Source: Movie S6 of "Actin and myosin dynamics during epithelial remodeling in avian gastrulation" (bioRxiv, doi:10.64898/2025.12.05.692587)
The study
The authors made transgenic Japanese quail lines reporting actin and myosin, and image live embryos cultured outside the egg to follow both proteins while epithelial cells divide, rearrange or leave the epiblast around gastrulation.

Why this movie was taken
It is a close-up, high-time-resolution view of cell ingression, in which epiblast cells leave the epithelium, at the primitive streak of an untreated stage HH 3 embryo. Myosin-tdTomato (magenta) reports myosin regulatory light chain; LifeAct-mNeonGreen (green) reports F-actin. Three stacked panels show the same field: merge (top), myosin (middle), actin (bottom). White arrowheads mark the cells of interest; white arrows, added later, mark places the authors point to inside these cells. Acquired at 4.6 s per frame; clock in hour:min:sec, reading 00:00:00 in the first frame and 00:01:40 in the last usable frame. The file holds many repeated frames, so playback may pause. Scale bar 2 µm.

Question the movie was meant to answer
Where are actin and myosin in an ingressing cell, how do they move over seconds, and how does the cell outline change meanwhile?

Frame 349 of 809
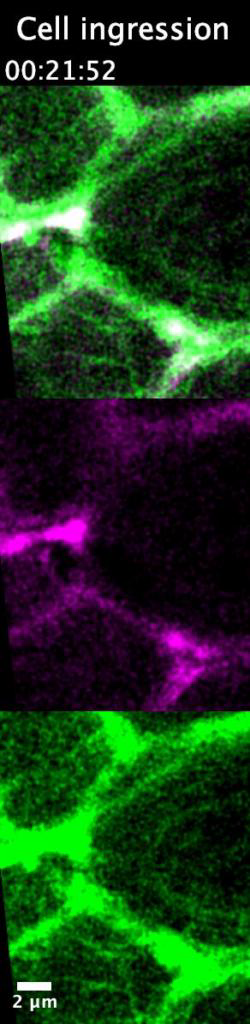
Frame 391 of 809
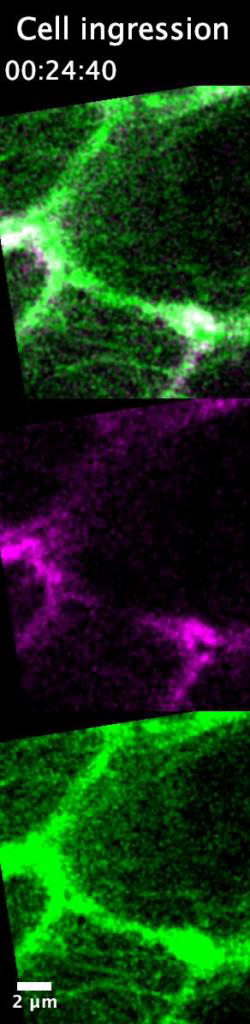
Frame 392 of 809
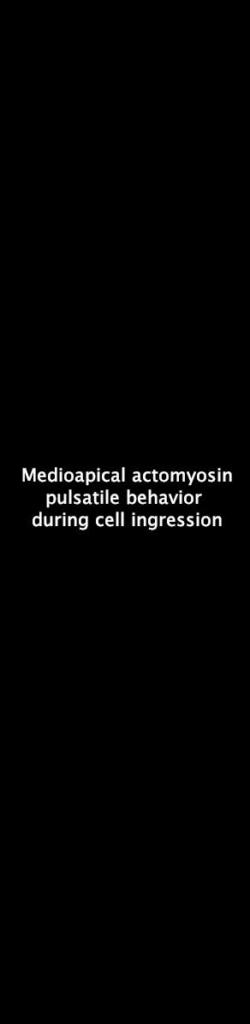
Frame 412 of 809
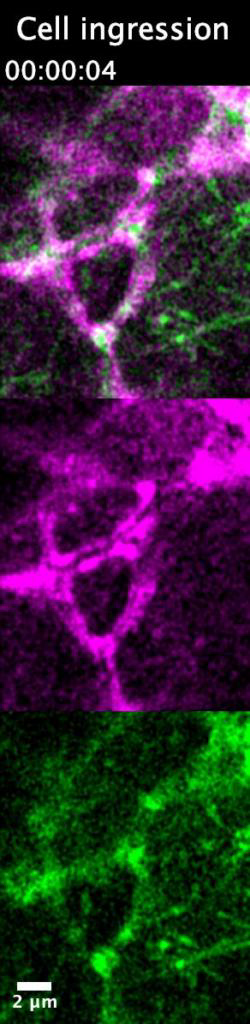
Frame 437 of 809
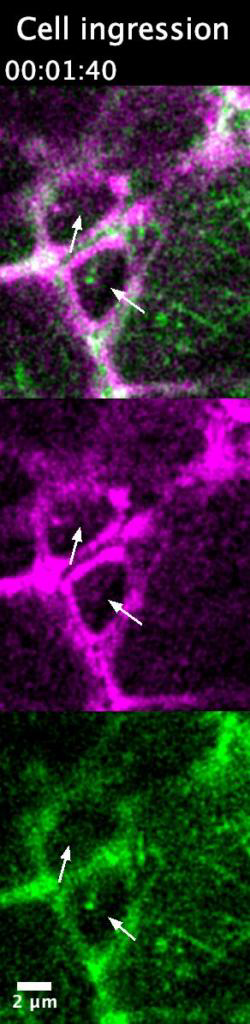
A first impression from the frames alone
Fine F-actin spikes radiate from the closure site into the large neighbour as the myosin knot vanishes. Seen: at 23:28 the actin border facing the large neighbour is smooth. At 24:24 it carries several short, hair-like actin projections pointing into that cell. They are largely gone at 24:40. The isolated myosin knot fades and disappears between about 24:08 and 24:24. Inference: loss of the last constricted apical remnant may release tension and trigger a brief actin burst in the neighbour, or the neighbour may make microvilli or finger-like contacts as it covers the site. A small focus rise onto apical microvilli is the main alternative. The earlier notes describe the knot loss but not the spikes.

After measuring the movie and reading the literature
Actin bristles recur, not tied to knot loss
In one quail embryo movie, short actin bristles appear along a cell border for some ten seconds as a nearby myosin clump fades, but a similar comb appears on the same border about two minutes earlier while the clump is intact, so nothing here shows that losing the clump causes them.

What could not be tested comes first: there are no z-stacks, no membrane marker and only one knot loss in this movie, which ends 8 s after the last spiky frame. Whether the bristles are membrane protrusions, cortical fibres or a scanning effect remains open.

An ingressing epiblast cell closes its apex with an actomyosin belt. Here a myosin knot lingers at the closed vertex, then fades. The lead was that fine actin spikes burst into the large neighbour as the knot went.

Both descriptive parts are there. The knot falls from 243 to 114 grey levels between 24:00 and 24:32 while another knot stays near 240. During 24:16-24:32 the adjacent actin border is frayed by bristles roughly 0.5-1.2 µm long, and at 24:40 it is mostly smooth. Row coherence and ridge energy at 24:24 both rank first of 71 sampled frames.

The link is not supported. With three criteria combined, chosen after seeing the data, 4 of 71 frames qualify, in two episodes. One, at 22:08-22:16, has the knot fully bright; only 1 of 2 coincides with knot loss. The earlier comb is visible and more regular. Measured perpendicular to the border, 22:16 ranks first, and 24:24-24:32 is ordinary. The same cell's lower border is also high at 22:16 and 24:32, though not at 24:24, and its upper borders are not. Across 71 frames two of three bristle scores show no relation to knot intensity; the third, ridge energy, is weakly negative (-0.30), the direction the lead predicts.

I favour intermittent fine apical actin texture. The authors report microvillus-like actin protrusions on this epithelium at an earlier stage, and chick apical endfeet carry similar live microspikes (PMC8995095). Focus drift may contribute, since green rises across the cell in the last minute. But haze does not step up at 22:16, and haze at 5 µm from the border does not track ridge energy, so focus alone is not shown. A scanning or motion contribution also stays open: teeth lie near image rows, and green and myosin row profiles correlate at 24:32 (0.69) but not at 22:16 (0.02).

Figs 1, 3 and 5 and Supplementary Fig 3 show no such spikes at closure. One other closure with an actin reporter, in S5 at 13 s per frame, shows lumpy actin without resolved hairs. The claim kept is narrow: in one movie, bristles appear intermittently on one border, and their coincidence with a real knot loss is not evidence of cause.

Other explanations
1. Scan or sample-motion artefact, helped by display saturation and noise, about 25%. For: teeth lie nearly along image rows in both episodes; at 355 the best tilt (-15 deg) is near the frame tilt (about 8-10 deg); green and myosin row profiles correlate 0.69 at 389, rank 1 of 71, median 0.14. Against: that correlation is 0.02 at 355 and 0.45 at 387; two sides of the upper junction do not shift together (r -0.28 to 0.17, noisy edges); no consistent period or tilt. Unresolved.

2. Actin burst in the neighbour triggered by knot loss, about 8%. For: 385-389 falls within the knot's decline, and 387 has rank 1 energy and row coherence. Against: the 353-355 episode with intact knot; 389 also high at the lower border; 1 event.

3. Membrane blebs or finger-like contacts covering the site, about 12%. For: the paper links gaps to blebbing and neighbour cortex thickening. Against: S4 bodies are round, not hair-like; no membrane marker here.

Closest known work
Nearest: the source preprint (10.64898/2025.12.05.692587, opened): microvillus-like actin protrusions on quail epiblast with the same reporter; earlier stage, not at a closure site.

PMC8995095 (opened at passages): live chick neuroepithelial apical endfeet bear actin-rich microspikes (0.66 µm), lamellipodia-like and filopodial protrusions; similar size, other tissue and stage.

PMC7810754 (opened at passages): neighbours of extruding MDCK cells form basal lamellipodia and apical cables; a neighbour response, but broad, basal and slower.

PMC10171865 (opened at passages): mouse streak ingression by ratchet-like constriction; no neighbour spikes in passages read.

Left as new: only that bristles can be seen intermittently beside a closing ingression site at HH 3, in two brief episodes of one movie, of untested identity.

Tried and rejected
Pixel autocorrelation in fixed boxes: noisy, border drifts. Thresholded tooth area: 389 stands out at one threshold only (421 px at T=110, 54 at T=170). Period search: inconsistent, 10-19 px. Two-sided junction jitter test: negative but noisy. Orientation filter: single-frame peaks also occur in other boxes (upper cell 2.60 at 365), so one-frame peaks, including 355, are weak alone. Frame 327 also scores high normal to the border (1.81) but is not in the combined-criteria set. A broad focus-rise explanation was weakened by the haze test.

